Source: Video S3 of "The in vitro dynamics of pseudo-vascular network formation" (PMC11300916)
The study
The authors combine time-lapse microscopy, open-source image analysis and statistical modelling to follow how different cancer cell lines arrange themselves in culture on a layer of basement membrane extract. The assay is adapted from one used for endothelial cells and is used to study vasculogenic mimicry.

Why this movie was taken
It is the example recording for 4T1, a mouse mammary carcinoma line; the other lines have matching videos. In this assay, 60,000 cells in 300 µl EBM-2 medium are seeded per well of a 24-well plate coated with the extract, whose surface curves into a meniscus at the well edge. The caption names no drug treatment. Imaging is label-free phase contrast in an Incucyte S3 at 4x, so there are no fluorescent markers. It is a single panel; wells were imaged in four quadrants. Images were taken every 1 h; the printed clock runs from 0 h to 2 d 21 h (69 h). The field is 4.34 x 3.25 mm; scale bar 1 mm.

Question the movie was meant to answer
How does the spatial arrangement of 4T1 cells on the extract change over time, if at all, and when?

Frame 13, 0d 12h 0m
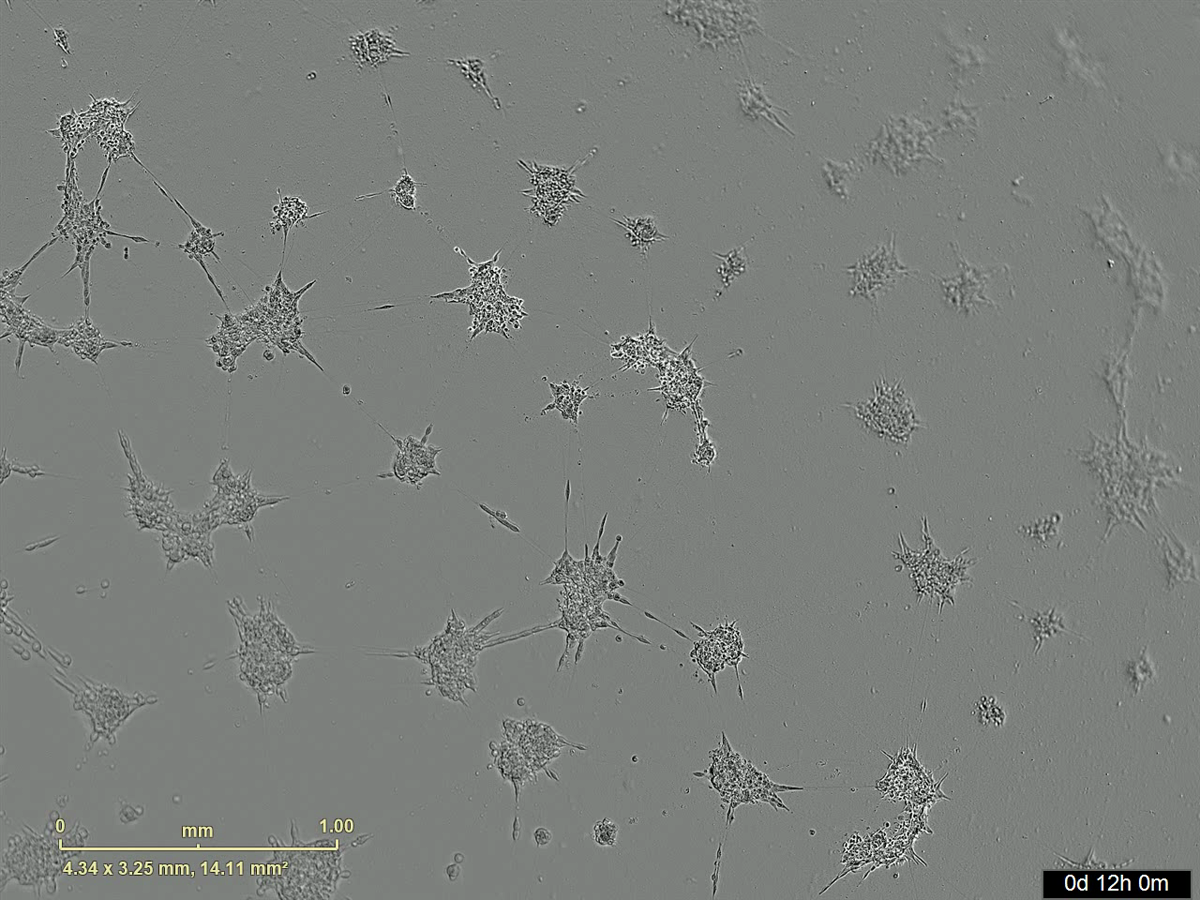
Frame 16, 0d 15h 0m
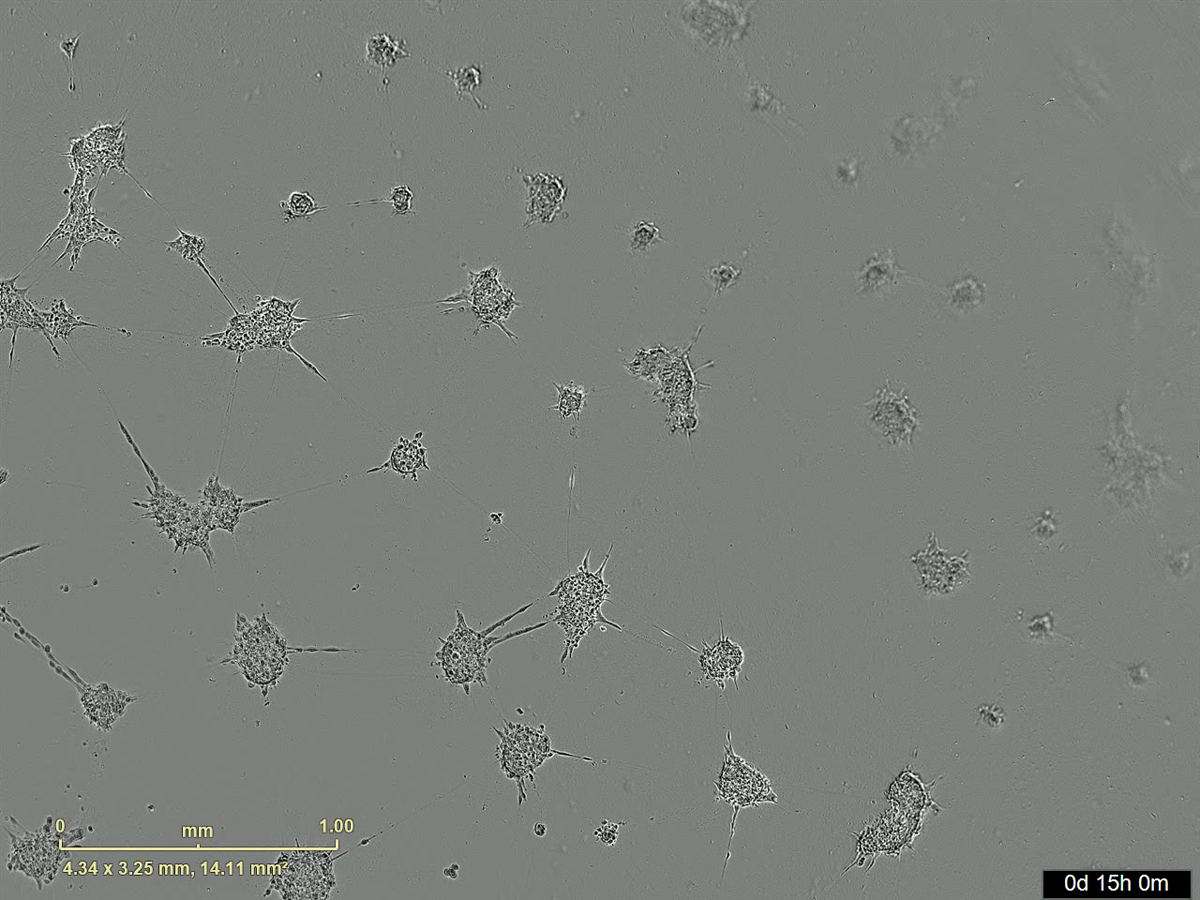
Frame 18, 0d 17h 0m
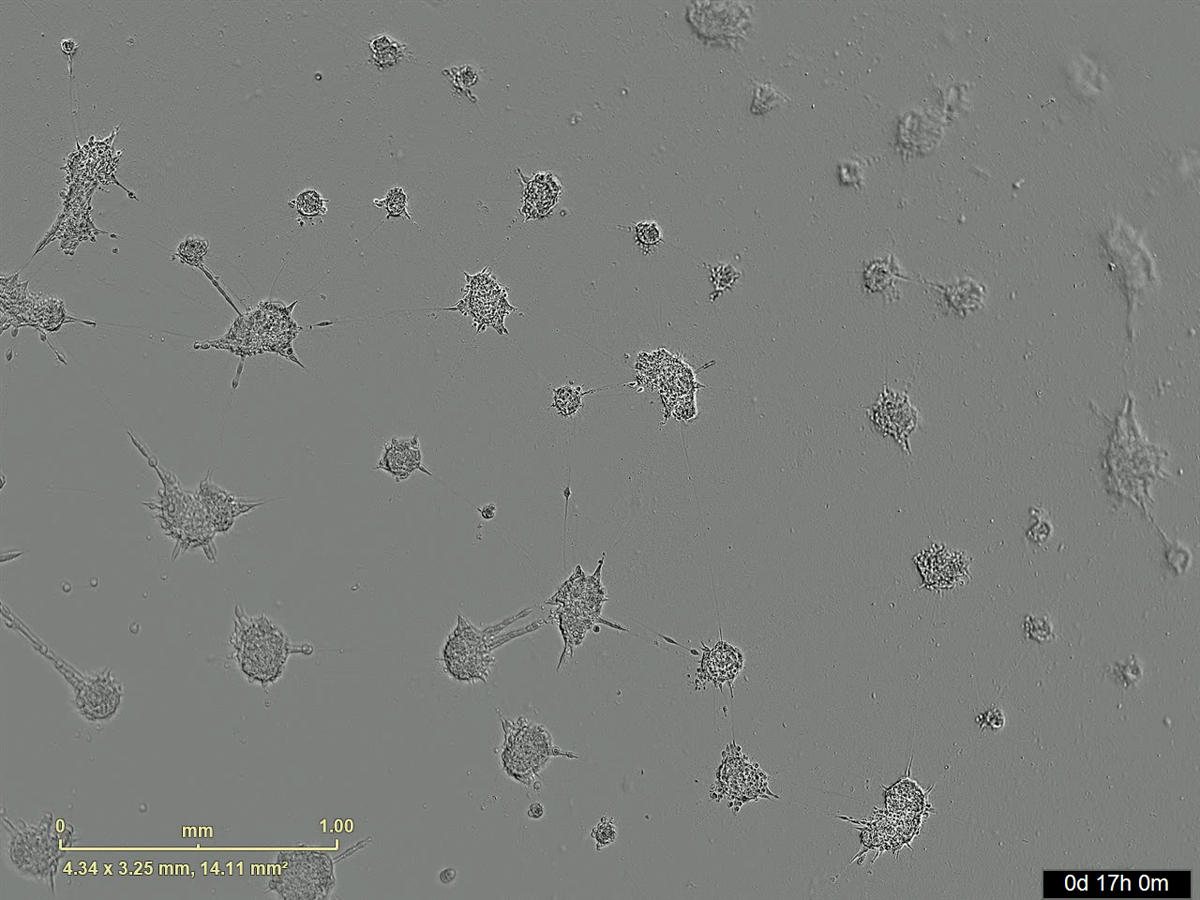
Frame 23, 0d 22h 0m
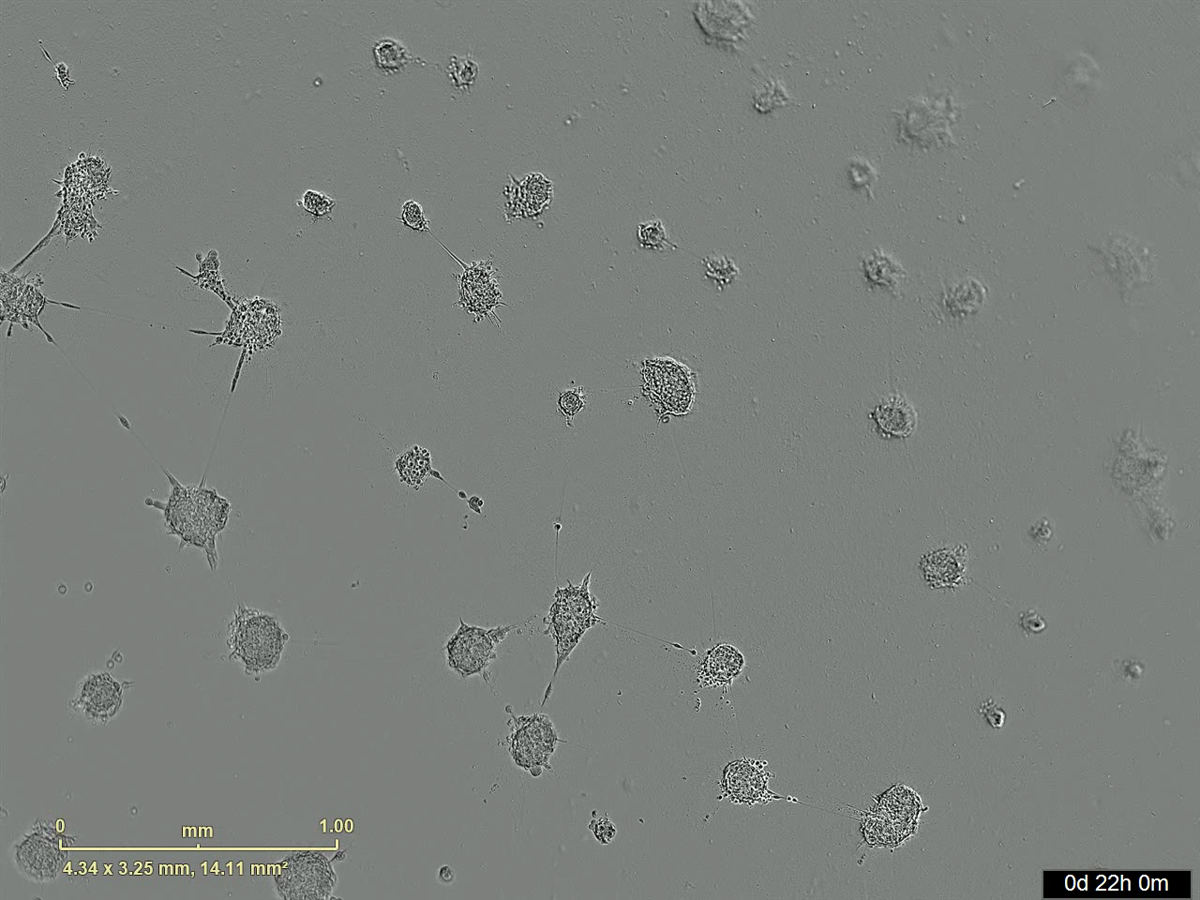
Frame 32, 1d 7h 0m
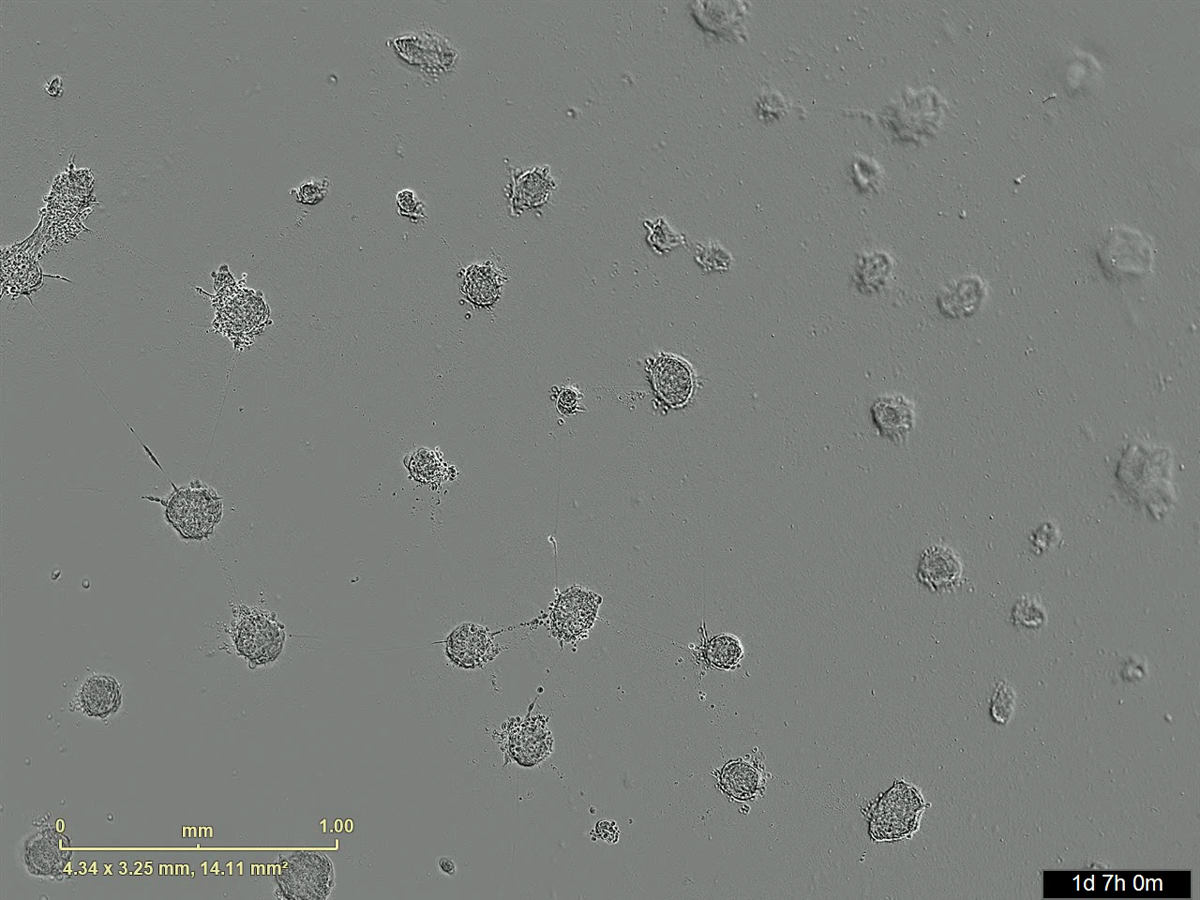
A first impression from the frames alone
Coalescence seems to slow with age: early shapes round in hours, late fusions stay notched for more than a day. Seen: the central ring filled by about 12 h and the crescent rounded between about 12 and 22 h. The upper pair fused by 1d 4h, then became L- or V-shaped and had not rounded by 2d 21h. The two small islands that touched at about 1d 15h still show a notch 30 h later. Established: fluid-like aggregates round under tissue surface tension, while jammed or matrix-encased ones show arrested coalescence. Inference: aggregates may become more solid with time through maturing junctions, deposited matrix, falling motility or cell death. Position is a confound because the slow cases lie higher on the meniscus.

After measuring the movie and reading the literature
One late clump pair rounds slowly; ageing untested
In one mouse breast-cancer culture, the only late-merging pair of clumps that could be followed cleanly rounded up about two to three times more slowly than two first-day clumps, but another first-day clump was just as slow and the pair's notch filled at a similar pace, so a slowdown with age is not shown.

The test the claim needs, young and old aggregates of equal size paired on fresh gel, cannot be run on this movie, and the counts available here do not support a general slowing with age.

4T1 cells on basement membrane extract form a network that breaks into compact aggregates by about a day. The first reader saw early shapes rounding in hours and later fusions staying notched, and inferred that aggregates become more solid.

What survives is narrow. Two first-day crescents lose elongation with time constants of 6-8 h, whereas the one late pair that can be followed cleanly, the two small islands, takes 14-18 h although it is smaller. This ordering holds at three segmentation settings. Against it, only three of four early events are fast: the former ring mass takes 14.5-17.7 h. Of three late events, one is cut by the image edge throughout and one is interrupted. The islands do round, from an aspect ratio of about 2.4 to about 1.2.

The persisting notch is weaker evidence than it looks. It remains visible to the end, but its relative depth falls to 0.18 within about 8-10 h of bridging and to 0.15 later, near the crescents' best values of 0.13-0.14. The rise afterwards also occurs in an early crescent lying beside debris, so it cannot be interpreted.

The upper pair is misread. It was compacting by 34 h, then sent out a lobe, and a third mass came in from the top edge at frames 37-38 and joined. Its L shape is not a simple failure to round.

Starting states also differ. The crescents are loose network fragments that shrink while rounding; the islands are compact and keep their area. Some late outlines change without visible fusion: one mass goes from aspect ratio 1.2 to 2.4. This is not general: 17 of 26 linked masses became more elongated, p = 0.11. Position on the meniscus is neither shown nor excluded.

None of five other movies opened shows the contrast, and none gave matched fusions. B16-F10 and 4T1-T fields become rounder late.

The source paper measures 4T1 from 3 to 15 h (Figs 2 and 5) and mentions only a following 'cell aggregation period'; its supplementary figures were not viewed as images. The nearest paper opened shows slower fusion with maturation in cartilage spheroids, and an ovarian cancer study shows mature spheroids that no longer coalesce. What is left as new is one slow 4T1 pair.

Seen: one slow late pair and one misread example. Untested: age, matrix, junctions, motility and cell death as causes.

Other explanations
1. Age-related solidification, about 15%. FOR: islands 14-18 h against crescents 6-8 h although smaller (tau/R 0.12-0.17 against 0.05-0.06 h/um); precedents in checks. AGAINST: only 1 clean late event; 1 of 4 early events is as slow (tau/R 0.11-0.14); the islands' notch fills in about 8-10 h, similar to the crescents. The deciding test, young and old aggregates paired on fresh gel, cannot be run on this movie.
2. Position on the meniscus, about 15%. FOR: islands and the strongest elongation are in the upper right; the paper reports altered gel mechanics at the edge. AGAINST: late AR against distance from an assumed centre rho 0.33, p = 0.10; change in AR rho 0.23, p = 0.26; one lower-left mass near the centre also elongates, 1.07 to 1.67.
3. Segmentation, debris or focus artefact as the whole cause, about 10%. FOR: debris clearly corrupts solidity and notch depth of the upper crescent after 24 h. AGAINST: the AR ordering of islands and crescents holds at three settings.

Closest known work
Nearest opened: PMC9461702 (passages): cartilage-forming spheroid pairs fuse more slowly with maturation, days 1-21, 20-35 pairs per condition. Same claim; different cells and time scale, and properly controlled.
PMC8358442 (passages): young ovarian cancer spheroids coalesce in 24 h, mature ones with a basement-membrane coat do not; collagenase IV partly reverses it. Closest cancer case.
PMC10483614 (passages): cancer clusters in Matrigel or BME join by outgrowths, then compact, round in some lines and protrusive in others.
Not opened, abstracts only: PMC7387529 (fusion beyond liquid drops), PMC5338862 (tumour-cell coalescence in Matrigel), PMC10189430 (hydrogel viscoelasticity and fusion).
Left as new: only that one 4T1 pair on this extract rounds slowly within two days; the phenomenon is known.

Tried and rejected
Population loss of roundness: 17 of 26 up, p = 0.11, not shown. Dependence on size (rho -0.15, p = 0.46) or distance from an assumed well centre (p = 0.10 and 0.26): not shown. Solidity and notch depth as proof of late arrest: rejected, because an early crescent beside debris gives the same late values. My earlier use of the re-deepening notch as evidence of active change: withdrawn for the same reason. Field-wide solidity: dominated by debris. Pair at (600,400)-(665,386): meets only about frame 60, too late to fit. Left-edge pair: clipped throughout. Not run: neck width for every fusion, other quadrants (not supplied), matched fusions in other movies.

